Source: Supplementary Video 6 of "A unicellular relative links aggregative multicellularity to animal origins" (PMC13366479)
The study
The authors grow M. vibrans, a marine, free-living, bacteria-eating protist, with different bacteria and ask whether its cells come together into multicellular groups, and what such behaviour might mean for animal origins.

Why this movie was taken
Most of the work uses strain Tong; this movie shows a second environmental isolate, strain L27 (DSM 114853), as first obtained, grown in 5% seawater complete medium. The culture is xenic (it carries a mixed bacterial community) and holds two eukaryotes, identified by 18S sequencing: the larger cells are Paraphysomonas imperforata and the smaller cells are M. vibrans. It was filmed before the two were separated. Single panel, colour transmitted-light view, apparently without fluorescent markers; colours report no label. Scale bar 20 µm. The frame interval, total duration and culture age are not stated, and no clock is printed. The paper does not identify the granular clumps or thread-like material in view.

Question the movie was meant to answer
What kinds of cells are in this culture, and how is each kind arranged and how does it move?

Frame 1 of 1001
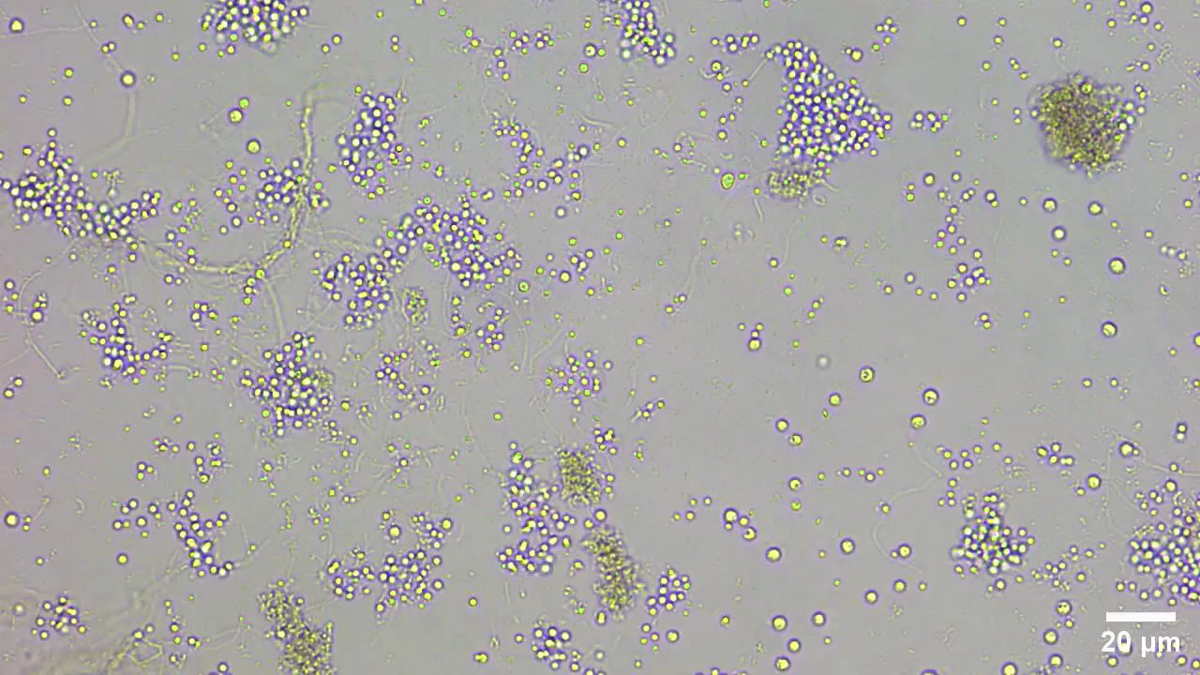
Two bacteria-eating protists share this culture with the mixed bacteria that feed them. *Ministeria vibrans*, the smaller, belongs to the filastereans, close unicellular relatives of animals; other work describes it as a round cell with fine, stiff microvilli, often tethered by a flagellum-like stalk on which it vibrates. *Paraphysomonas imperforata* is a colourless chrysophyte. Elsewhere its genus swims with two unequal flagella, trailing a slender stalk, and anchors by that stalk to feed (PMC4238902), so resting cells are expected as well as swimmers. Neither microvilli, flagella nor stalks are resolved here, so size must separate the species, and intermediate cells remain uncertain.

At this moment the small cells, about 2–3 µm across, are unevenly distributed: many sit in irregular groups, from a few cells to several dozen, while others lie singly or in pairs. Some groups look piled up, with cells at different focal depths, and several border granular clumps or threads, perhaps bacterial material that offers food or a surface. The larger cells, about 3.5–5 µm and some with visible internal granules or vacuoles, are mostly solitary, especially in the open areas.

A still cannot distinguish adhesion from crowding at food, settling, or daughters staying together after division. The movie can test whether grouped cells hold their positions while the larger cells move independently.

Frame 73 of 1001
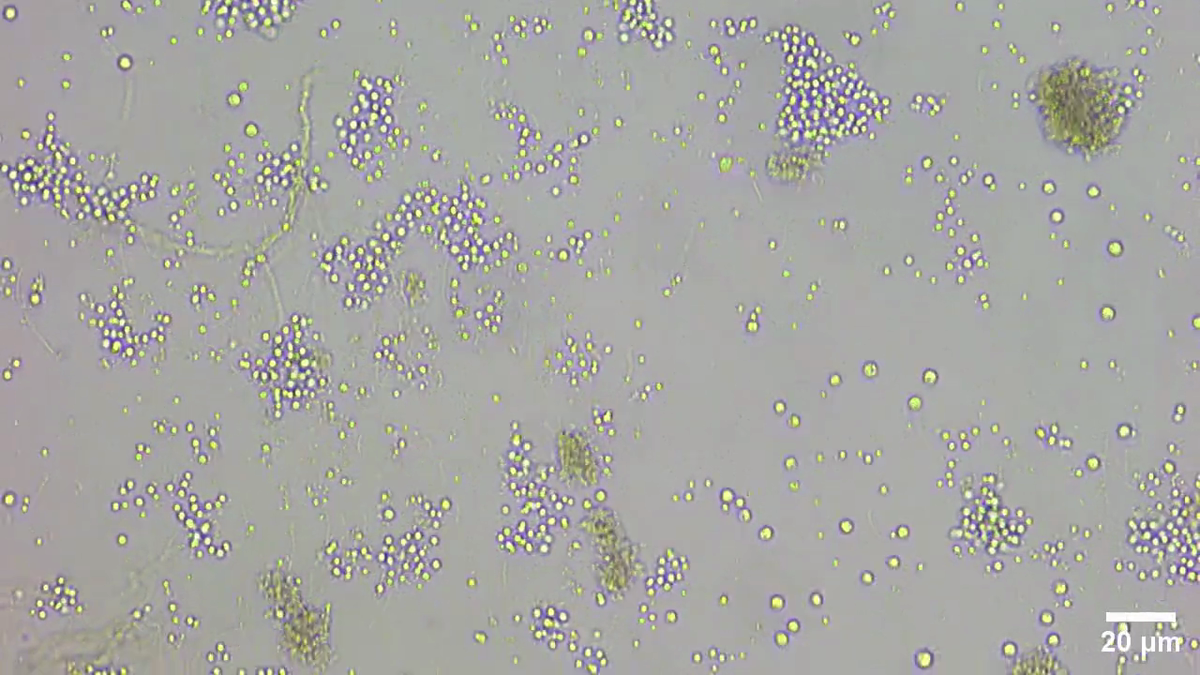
Most cells of both species stay in place, but the larger, probable *Paraphysomonas* cells are not quite still. While focus is steady at the start, isolated larger cells rock by about 0.1 µm around their resting points, whereas small, probable *M. vibrans* cells, grouped or single, stay within about 0.03 µm, close to the measuring limit. Gentle rocking is what a flagellate tethered by a stalk might show, but no stalk is visible. The small cells show no obvious vibration, and their groups neither disperse nor visibly gain members. Holding position fits adhesion, but single small cells hold position too, so attachment to the bottom could explain it equally well.

One larger cell moves about 3–4 µm, nearly a body length, relative to its still neighbours between frames 25 and 37, then stops: a brief independent displacement, perhaps flagellar. A pale, out-of-focus body drifts steadily about 8 µm nearby, probably suspended above the bottom. The stretched outlines in the latest frame come from the field moving.

When focus changes midway, bacteria-sized specks appear across the open ground, so potential food is not confined to the clumps. Small grouped cells then stay bright while small isolated ones darken, supporting heaped groups.

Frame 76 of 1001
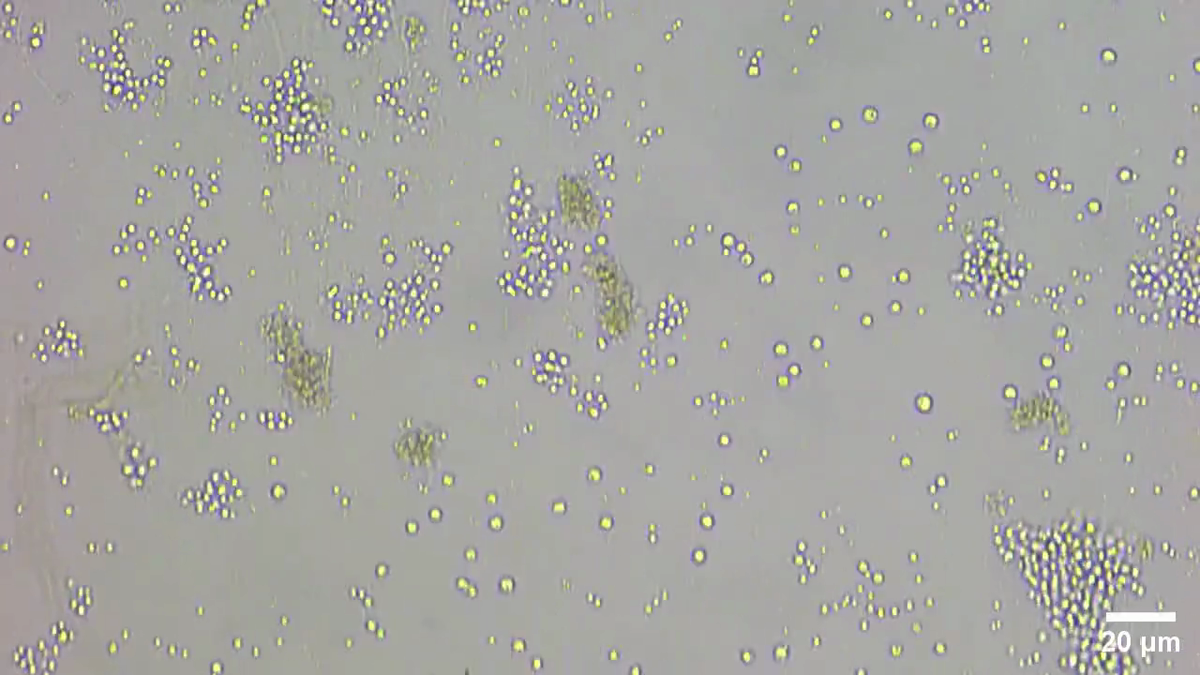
Neither species visibly rearranges in this short interval. The field has moved about 70 µm across the culture, and the small, probable *M. vibrans* cells that remain in view keep the same neighbours and group outlines, while the larger, probable *Paraphysomonas* cells hold their spacing. The streaked and stretched cells are blurred by that movement, so they are not swimming or changing shape.

The newly visible ground repeats the earlier pattern: larger cells are scattered singly across open areas, and small cells gather in groups. One group, cut off by the field edge, packs roughly a hundred or more small cells together across about 40 µm, with only a little granular material beside its visible part. A nearby granular clump has few small cells around it. Group size therefore does not simply follow the visible clumps, which slightly weakens crowding at them as the sole explanation. Adhesion, daughters staying together and local settling all remain possible.

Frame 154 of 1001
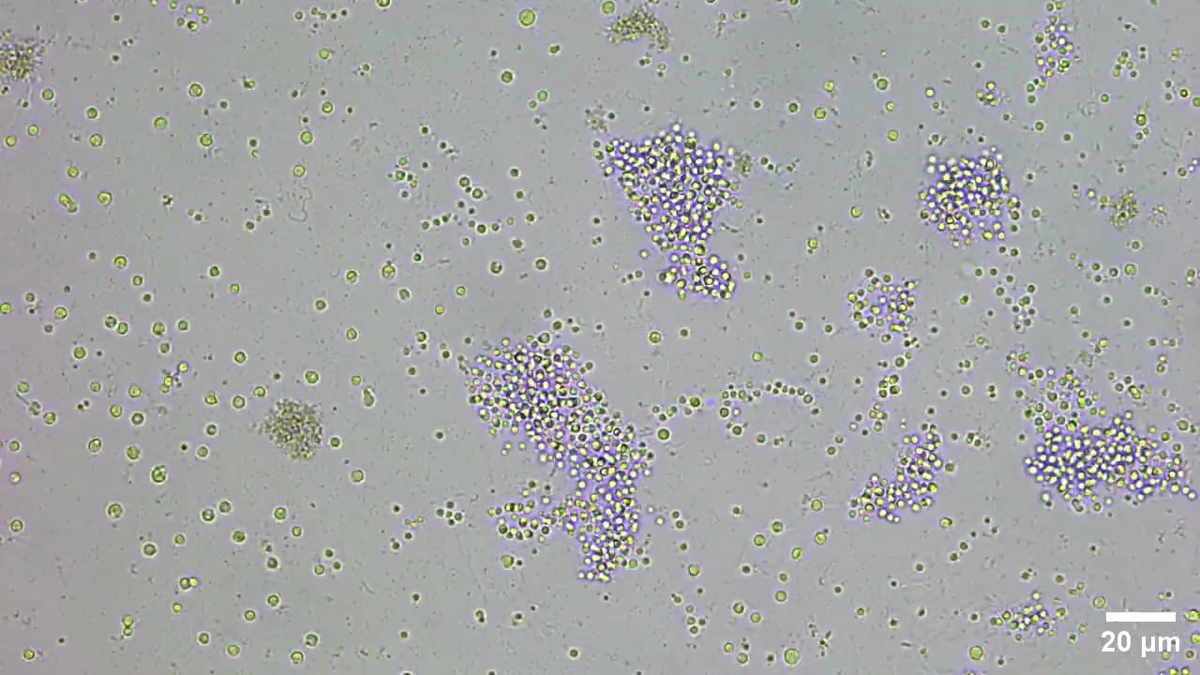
The small, probable *M. vibrans* cells form heaps rather than just flat patches, and the heaps hold together. Between frames 102 and 141, while the field is nearly still, resting cells of both species keep their places and spacing, and no cell visibly joins or leaves a group. One free body does move: between frames 125 and 131 it crosses about 22 µm of open ground between groups, roughly 7 µm every two frames, while its neighbours stay still. It is pale and blurred, so it is probably above the bottom, and its pace and curved path suggest swimming, perhaps by a *Paraphysomonas*.

Focus rises to the bottom, where bacteria-sized specks sharpen, and isolated cells of both sizes turn dark while most grouped cells stay bright, so much of each group sits higher.

The group earlier cut off by the field edge is now whole, about 40 by 50 µm. A newly visible neighbour, about 70 µm long, probably holds over two hundred cells, and small cells trail from it in a curved, bead-like line, perhaps along an unseen thread. Neither group has a large granular clump at its core, while one clump lies almost bare among scattered larger cells. This further weakens feeding at clumps as the sole cause. Stacking suggests that cells stick to one another or to a shared matrix, but passive settling and retained daughters remain possible.

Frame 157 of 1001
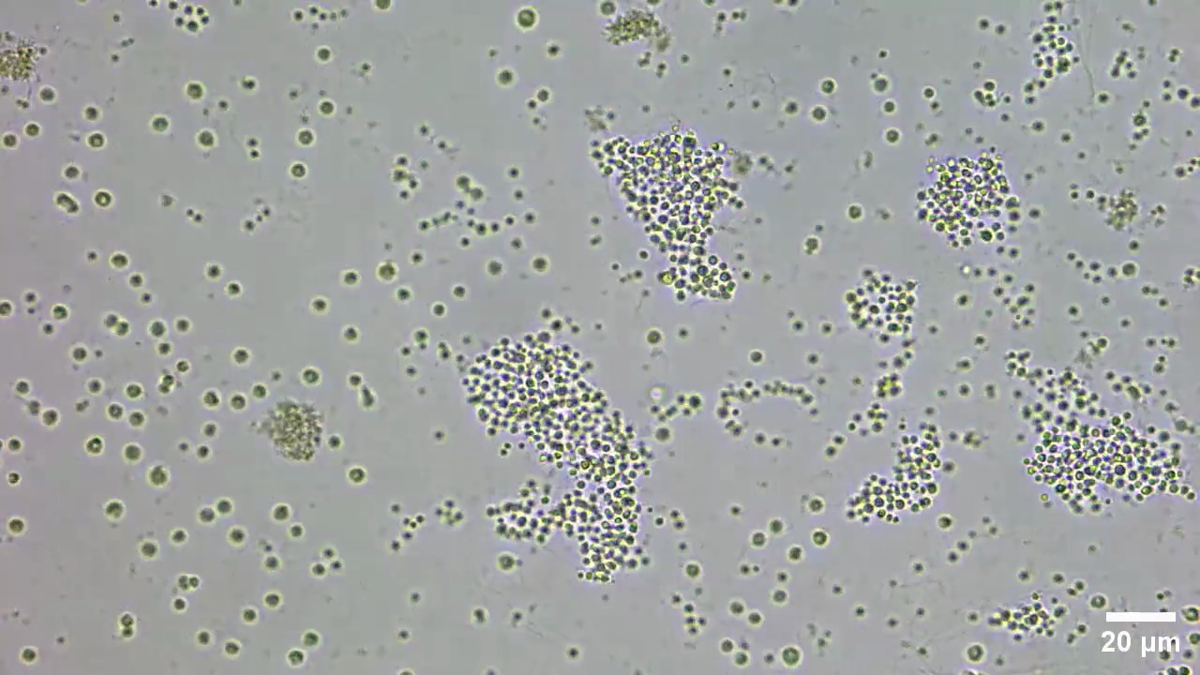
Neither species visibly rearranges in this short interval. The groups of small, probable *M. vibrans* cells keep their outlines and neighbours, the curved bead-like line stays intact, and the larger, probable *Paraphysomonas* cells hold their spacing. The cells' switch from bright to dark comes from refocusing, not a change in their contents.

The focal shift again shows cells at different heights. As the bacteria-sized specks on the bottom fade, grouped cells sharpen while many isolated cells blur into haloed dots. Within the larger groups, some cells darken before others, as expected if they are heaped. A few larger-looking cells sit among the small ones, so the groups may not be purely *M. vibrans*, although focus alters apparent size.

Fine threads also sharpen away from the bottom, one beside a small group. They could be bacterial filaments or secreted matrix, but nothing here shows that they hold cells together.

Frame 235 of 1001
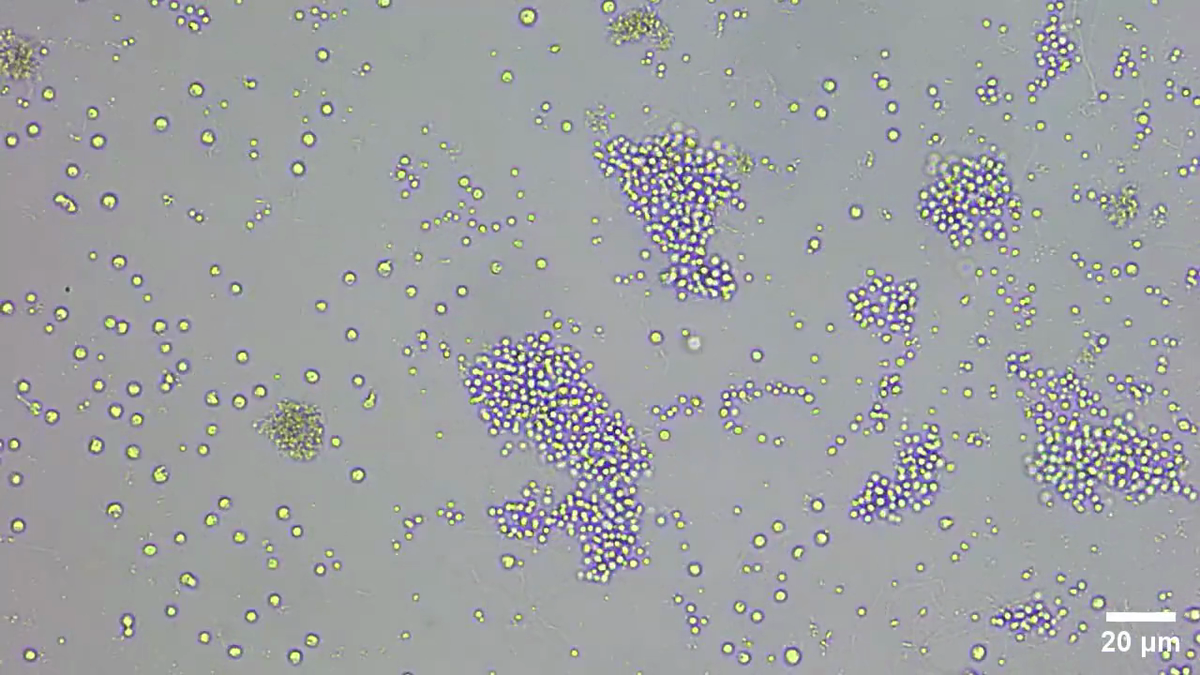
A larger cell swims freely among motionless groups, showing that at least one protist here is motile. From about frame 155 it circles in the open water between two groups, tracing a loop about 25 by 30 µm at roughly 7 µm every two frames. It is sharp when the bottom-dwelling cells are blurred, so it swims above them. Around frames 187–201 it comes down beside a resting larger cell, then moves slowly over the bottom, where it comes into focus with the settled cells and matches the larger ones in size. By frame 235 it is pale again and leaving. A smooth loop past stationary neighbours is active swimming rather than drift, and the size makes *Paraphysomonas* likely, although no flagellum is resolved. Another larger cell beside a group creeps about 6 µm.

The groups of small, probable *M. vibrans* cells keep their outlines and neighbours, and no cell visibly joins or leaves, even as the swimmer passes close by. The curved line also keeps its order and spacing, with no connecting thread visible.

A few cells at the edges of the larger groups now stay pale and blurred while their neighbours sharpen, further evidence of layering. The apparent gaps between grouped cells come from their bright, lens-like centres and do not show separation.

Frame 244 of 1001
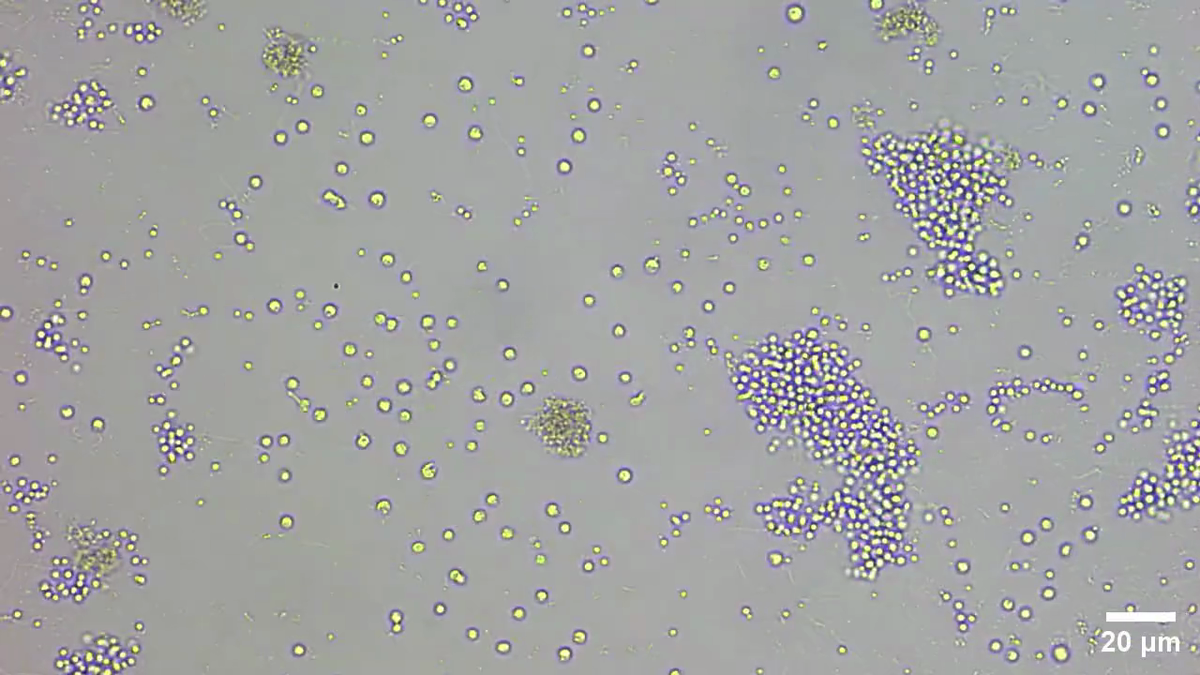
The groups of small, probable *M. vibrans* cells stay intact, and the larger, probable *Paraphysomonas* cells keep their spacing, while the field travels nearly 80 µm. The streaks are motion blur; this movement does not test how strongly the cells adhere.

Before that shift, the free cell moves about 7 µm in two frames past stationary neighbours, the same pace as in its loop, and its image broadens and fades, so it is probably climbing back into the water. Having briefly rested on the bottom among cells of its own size, it suggests that the larger cells can alternate between sitting and swimming, as *Paraphysomonas* does elsewhere.

The newly visible ground holds smaller groups, roughly ten to thirty small cells each. Some have no visible granular clump, while another borders one closely, so clumps may attract or hold some cells but are not needed for every group. Among the scattered larger cells, one two-lobed pair persists unchanged: perhaps a late division, or simply two cells touching.

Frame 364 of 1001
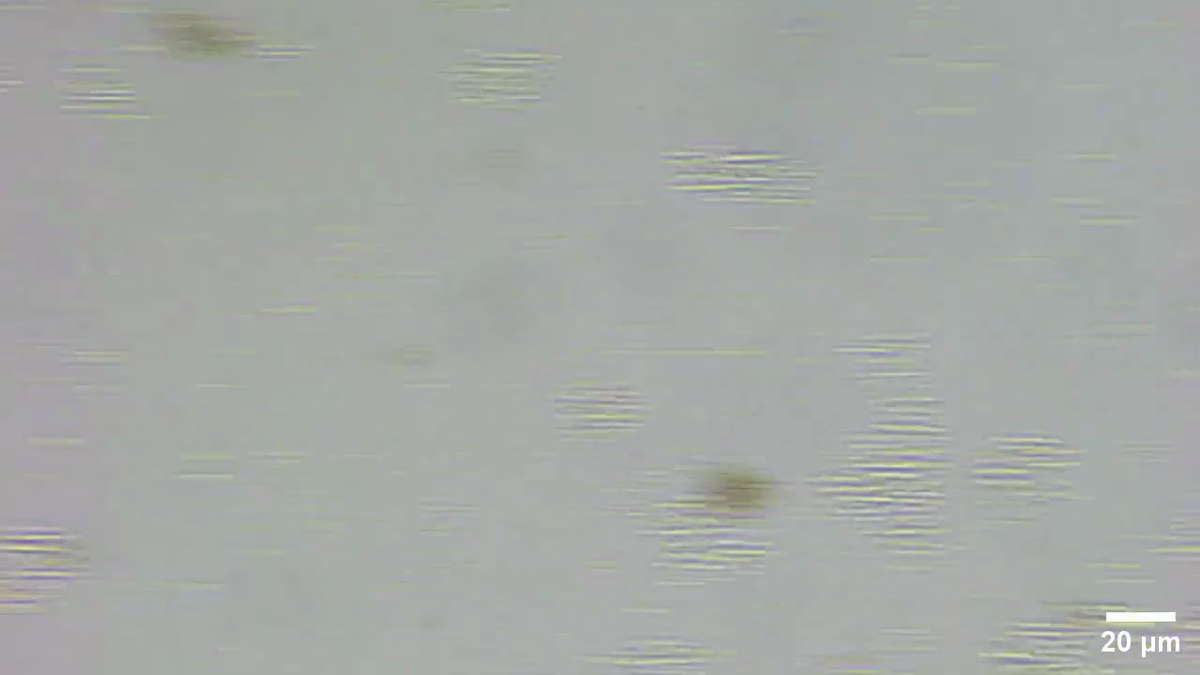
Larger, probable *Paraphysomonas* cells visit a group and a clump here without disturbing the small, probable *M. vibrans* cells. Around frames 265–275 one swims down to the edge of a compact group, stays against it until about frame 283, then swims off; no grouped cell follows or shifts. Another leaves its resting place by frame 279, travels about 14 µm, turns, and by frame 319 has come another 13 µm or so to sit on a small granular clump beside a large group, over a small cell already there. Feeding is possible in both cases but not seen. Most other larger cells keep their places, and groups stay intact through frame 324. Isolated cells again darken in bottom focus while many grouped cells stay bright, as heaps would.

The field then travels to a part of the culture where groups are more numerous and more varied in shape. Small cells form compact patches, a narrow column about 65 µm long and a mass with a bead-like tail; one patch abuts a granular clump, but several have none beside them. Such irregular outlines argue against one fixed body plan. They could arise from local division with daughters retained, from groups merging, or from cells sticking along threads, but none of these is seen happening.

In the current frame, the field has moved about 120 µm and the streaks are motion blur.

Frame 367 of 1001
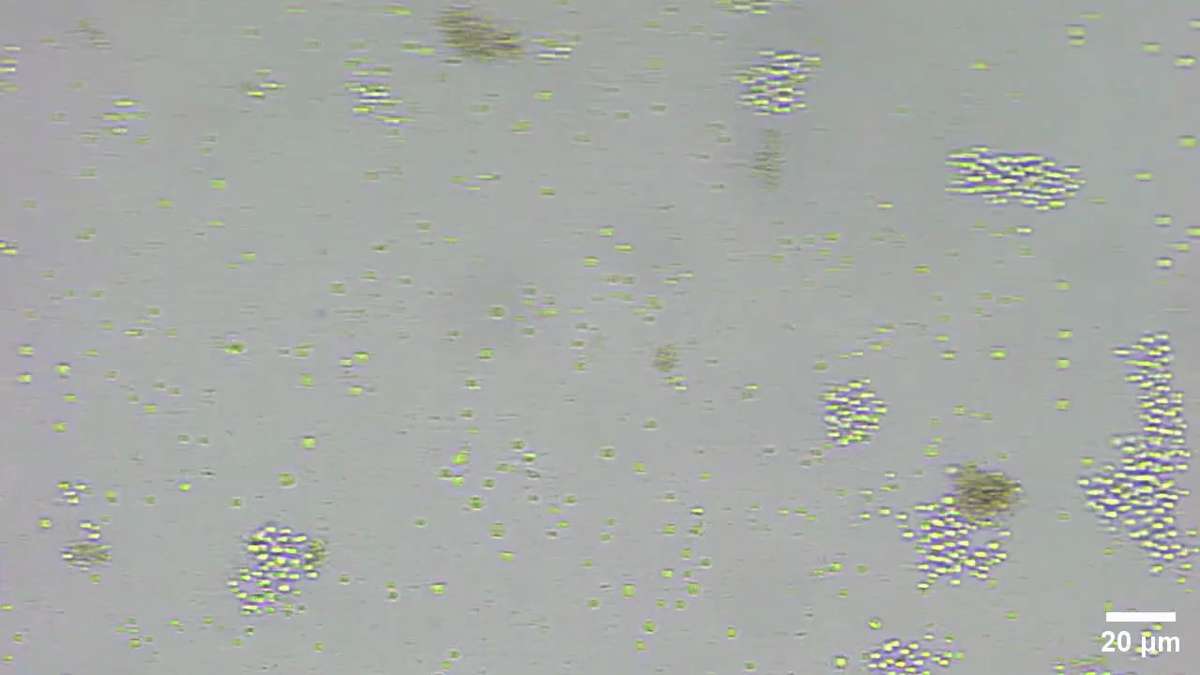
Neither species visibly rearranges in this short interval. The groups of small, probable *M. vibrans* cells keep their outlines and spacing as the field travels about another 70 µm, and the long column and the patch bordering a granular clump both reappear intact. The remaining sideways stretching of cells is motion blur, so cell shape and vibration still cannot be judged.

The newly visible ground adds a compact group of several dozen small cells, about 25 µm across, with granular material at one edge rather than at its centre. A smaller clump nearby has only a few small cells beside it, and others have almost none. Clumps and groups thus overlap only loosely, as before: the material may feed or hold some cells, or may simply have settled against them. Between the groups, larger, probable *Paraphysomonas* cells and many single small cells lie scattered, so grouping involves only part of the probable *M. vibrans* population.

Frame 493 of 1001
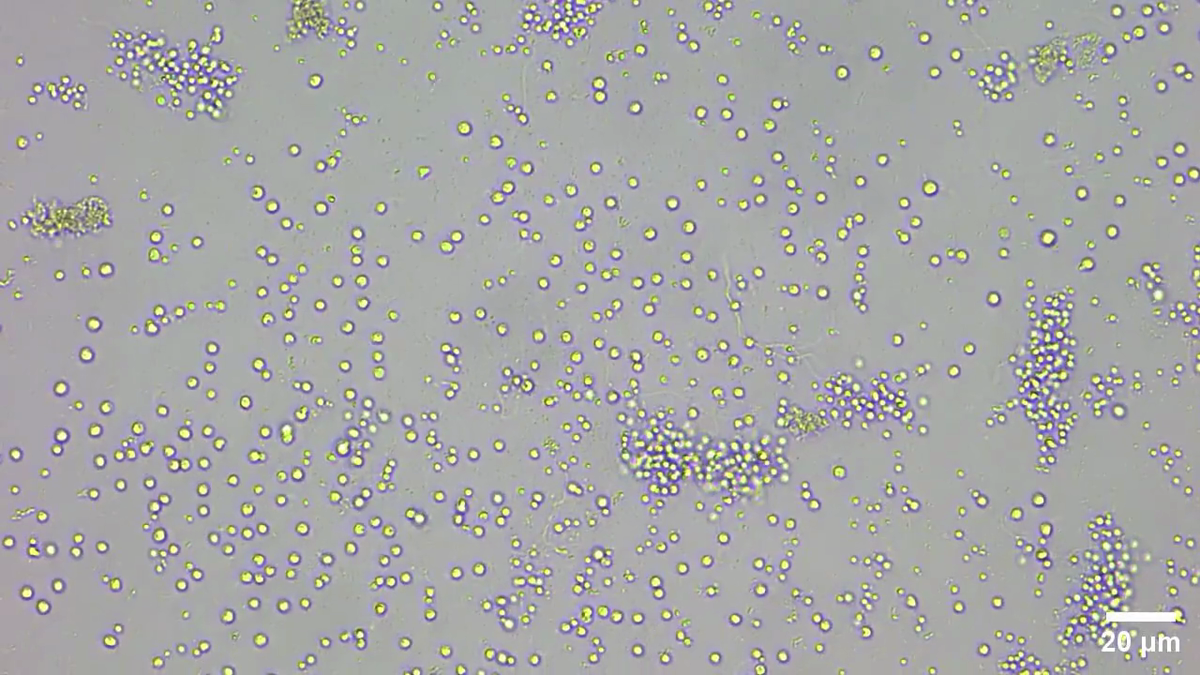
The two species settle very differently on the same bottom. As the field moves to new ground, the larger, probable *Paraphysomonas* cells become much denser, yet most remain single and separated by a few cell widths, with only occasional touching pairs. Amid them, the small, probable *M. vibrans* cells still pack tightly; one group nearly 50 µm long has blurred cells along its edges, consistent with stacking. High density or passive settling alone should crowd both species, so grouping more likely reflects something particular to the small cells, such as adhesion or retained daughters. The larger cells' spacing fits separate attachment, each feeding at its own spot: other *Paraphysomonas* anchor by a stalk to feed, and one species of similar size sits evenly spaced (PMC4238902). No stalk is resolved here.

Not every cell is settled. Between frames 453 and 459 one free body swims about 16 µm between the groups while its neighbours stay still, at the pace of the earlier swimmers.

Branching threads run beside and between several groups around frame 409, and finer ones lie near the current groups. They could be bacterial filaments or matrix that helps hold cells, but many groups have none visible. One elongated group and a nearby clump keep their layout from frame 451 onward, with no merging or dispersal visible.

